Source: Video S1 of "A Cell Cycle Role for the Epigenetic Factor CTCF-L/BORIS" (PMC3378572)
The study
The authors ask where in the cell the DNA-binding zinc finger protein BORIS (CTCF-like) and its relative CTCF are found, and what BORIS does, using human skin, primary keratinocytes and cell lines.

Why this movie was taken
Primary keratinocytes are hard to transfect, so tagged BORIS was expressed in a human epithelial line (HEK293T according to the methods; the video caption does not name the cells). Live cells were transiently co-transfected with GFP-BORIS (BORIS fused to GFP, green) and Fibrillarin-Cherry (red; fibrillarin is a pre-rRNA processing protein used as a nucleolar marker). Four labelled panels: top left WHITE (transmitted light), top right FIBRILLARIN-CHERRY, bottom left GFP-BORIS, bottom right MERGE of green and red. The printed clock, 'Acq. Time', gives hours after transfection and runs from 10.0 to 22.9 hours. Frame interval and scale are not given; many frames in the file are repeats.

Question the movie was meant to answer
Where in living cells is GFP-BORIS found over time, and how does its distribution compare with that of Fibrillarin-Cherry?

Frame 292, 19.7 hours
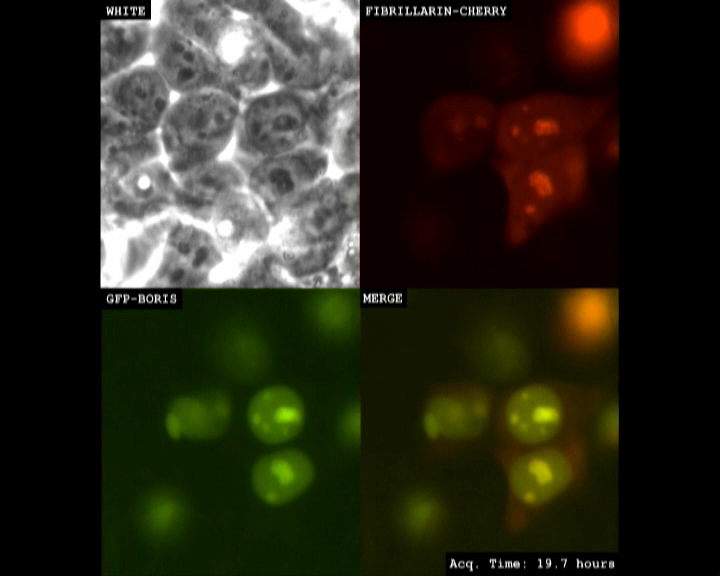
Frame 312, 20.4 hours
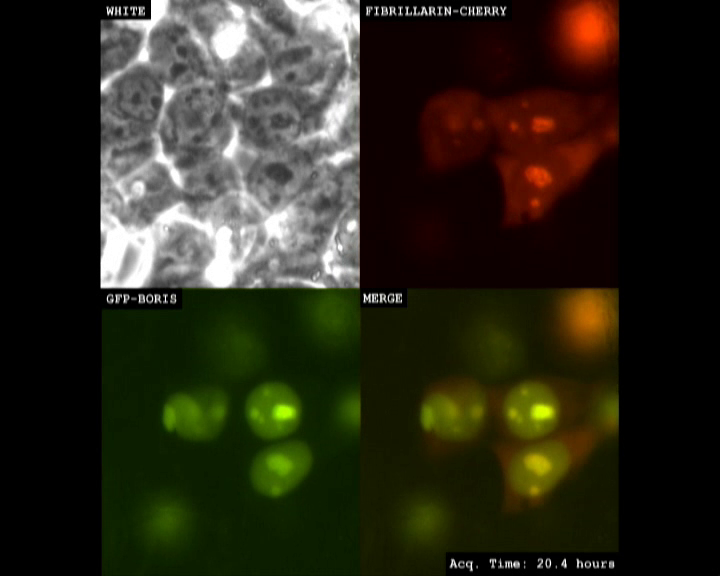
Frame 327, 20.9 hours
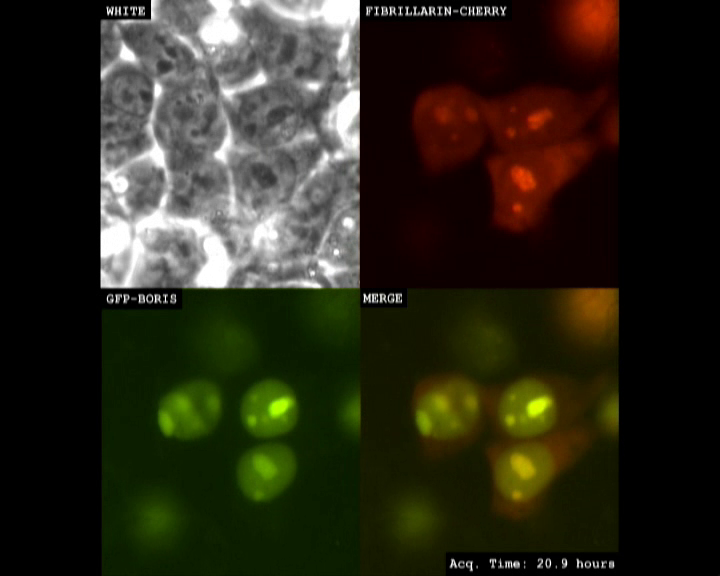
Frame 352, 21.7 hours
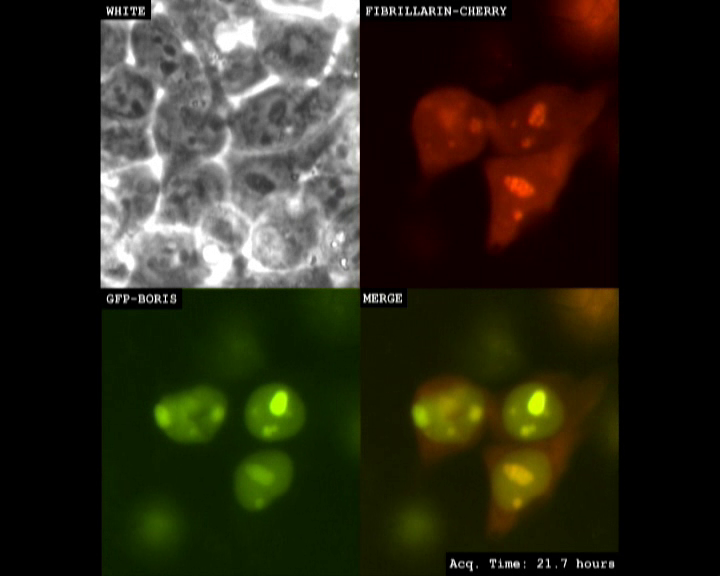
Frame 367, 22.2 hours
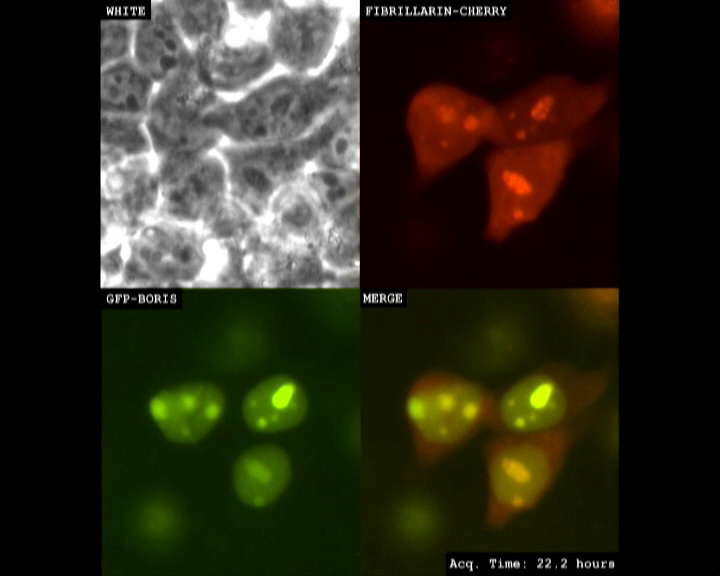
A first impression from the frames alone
Adjoining, initially similar cells diverge: one nucleolus keeps gaining BORIS while the other loses it although its fibrillarin rises. Seen: both nuclei have similar tag levels early and both enrich BORIS by 17.5 h. From about 19 h the upper main nucleolus brightens until it saturates the display, while the lower peak fades toward its nucleoplasm and the whole lower nucleus also seems to dim. Fibrillarin-Cherry in the lower cell stays strong or rises. Inference: nucleolar BORIS is not an irreversible overexpression sink. Its retention or stability may depend on cell-cycle phase, rRNA transcription state or BORIS turnover, independently of fibrillarin. Only two cells are involved, so this is a lead and not a rule.

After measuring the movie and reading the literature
One nucleolus loses BORIS enrichment, its neighbour gains
In one of three cells that could be followed, fluorescent BORIS in the nucleolus (the ribosome factory of the nucleus) became more than a third less enriched over four hours while a touching cell kept gaining it, but spreading out in a growing nucleolus can explain most of this as well as true exit can.

What could not be settled comes first. The cause is untested: this movie has no cell-cycle marker, transcription readout, exchange measurement or nucleolar volume, and the paper has no second movie. One test that true exit needs also came out against it: total BORIS signal inside the growing fibrillarin area of the losing nucleolus hardly changes (40.5 at 18.8 h, 41.1 at 22.9 h).

What is seen is a divergence in one touching pair of cells. Both first concentrate tagged BORIS in the nucleolus. After about 19 h the lower cell, 1 of 3 that can be tracked, loses enrichment: its brightest nucleolar pixels fall from 147 to 109 grey levels, and the signal above nucleoplasm in a fixed disc falls 39%. Fibrillarin in those pixels rises until the display clips. The upper cell gains BORIS until it clips, and its unclipped second nucleolus also brightens. The third cell gains both tags.

The first reader's whole-nucleus dimming is not confirmed. The lower nucleoplasm is flat and total nuclear BORIS rises slightly. The cells were only roughly alike early.

The fall is unlikely to be optical. Background is constant. Blur strong enough to copy the fall would destroy the nuclear edge and fibrillarin texture, which stay sharp. Bleaching should not spare the nucleoplasm. Still, a shape change at 12-13 h removed a third of the green signal without touching the red, so widefield geometry remains a caution.

The best-supported account is ordinary. The two cells come to favour different plasmid products: the lower gains much fibrillarin and little BORIS, the upper the reverse. Such coupling of co-transfected genes is described, though plasmid levels were not measured here. The lower nucleolus meanwhile enlarges, and dilution predicts an excess fall of about 7.6 against 7.3 observed. Dilution is not complete as an account: by 21.5 h excess had fallen further than the small early growth predicts, and the same nucleoplasmic level went with two nucleolar levels. Clipped red makes the late area uncertain. Some exit is possible, at about one in ten.

The paper uses the movie for co-localisation only. Its Figure 3J prints the divergence without comment, and its Figure 10 model keeps BORIS in nucleoli throughout interphase. The nearest earlier paper reported progressive nucleolar accumulation in the same cell line, clear in 71% of cells; other proteins shuttle out of nucleoli. What remains new is one cell's later loss of BORIS enrichment, a weak lead.

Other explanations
1. Regulated exit linked to cell-cycle or rRNA transcription state (about 12%). FOR: excess falls at flat nucleoplasm, partly before the mask enlarges. AGAINST: mask total flat; second nucleolus hardly falls; no reporter for either state.
2. Displacement by Fibrillarin-Cherry or changed nucleolar composition (about 13%). FOR: the tags trend oppositely in 2 of 3 cells. AGAINST: the third cell gains both (19.8 to 22.9 h GFP 62 to 162, Cherry 58 to 208; confirmed with the second method).
3. Focus, thickness or haze (about 7%). FOR: between 12.0 and 12.8 h the lower nucleolar GFP fell 49 to 33 with Cherry 83 to 85 during a shape change, so one third can vanish for geometric reasons. AGAINST: then nucleoplasm fell in parallel; late it does not. Blur sufficient to give ratio 1.64 (sigma 6 px) cuts edge sharpness 0.110 to 0.066 and Cherry texture 0.155 to 0.098; real late values 0.098 and 0.168. Confocal volumes are not available, so not fully excluded.
4. GFP bleaching or degradation (about 3%). AGAINST: nucleoplasm flat, total not falling, neighbours brighten. Bleaching balanced by synthesis was not testable.
5. Display scaling: rejected for the loss.

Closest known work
Nearest, opened: PMC3139640. GFP-BORIS in live HEK293T accumulates progressively in nucleoli; 71.3 +/- 1.7% of 873 cells show clear nucleolar localisation. Same cell line, same kind of tag, gain and heterogeneity. Left as new: in 1 cell, later loss of enrichment, with fibrillarin followed in parallel.
PMC5928194 (opened): EGFP-TARG1 continuously shuttles between nucleolus and nucleoplasm and relocates after DNA damage; same kind of behaviour, other protein and a defined trigger.
PMC8099865 (opened): co-transfected genes compete for resources and can move oppositely; fits the opposite tag trends, not nucleolar.
PMC4219345 (opened): BORIS binds RNA and polysomes; no live nucleolar dynamics in the passages read.
PMC2993708 (not opened): CTCF with UBF at rDNA. PMC11347172 and PMC3848353 (not opened): nucleolar shuttling of other proteins.

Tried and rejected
My first draft read the loss as net redistribution out of the nucleolus; the mask-total test came out against that, so it is narrowed to loss of enrichment. Also tested: display rescaling (rejected); defocus (unlikely); whole-nucleus dimming (wrong); strict tag competition (third cell speaks against). That the pair are sisters whose cytoplasm separates near 19 h is unproven: a faint border is already visible at frames 100-160 and no division is in the movie. The third cell's track before about 16 h jumped object and was not used. The count of 79 time points in the first draft was wrong; it is 78.

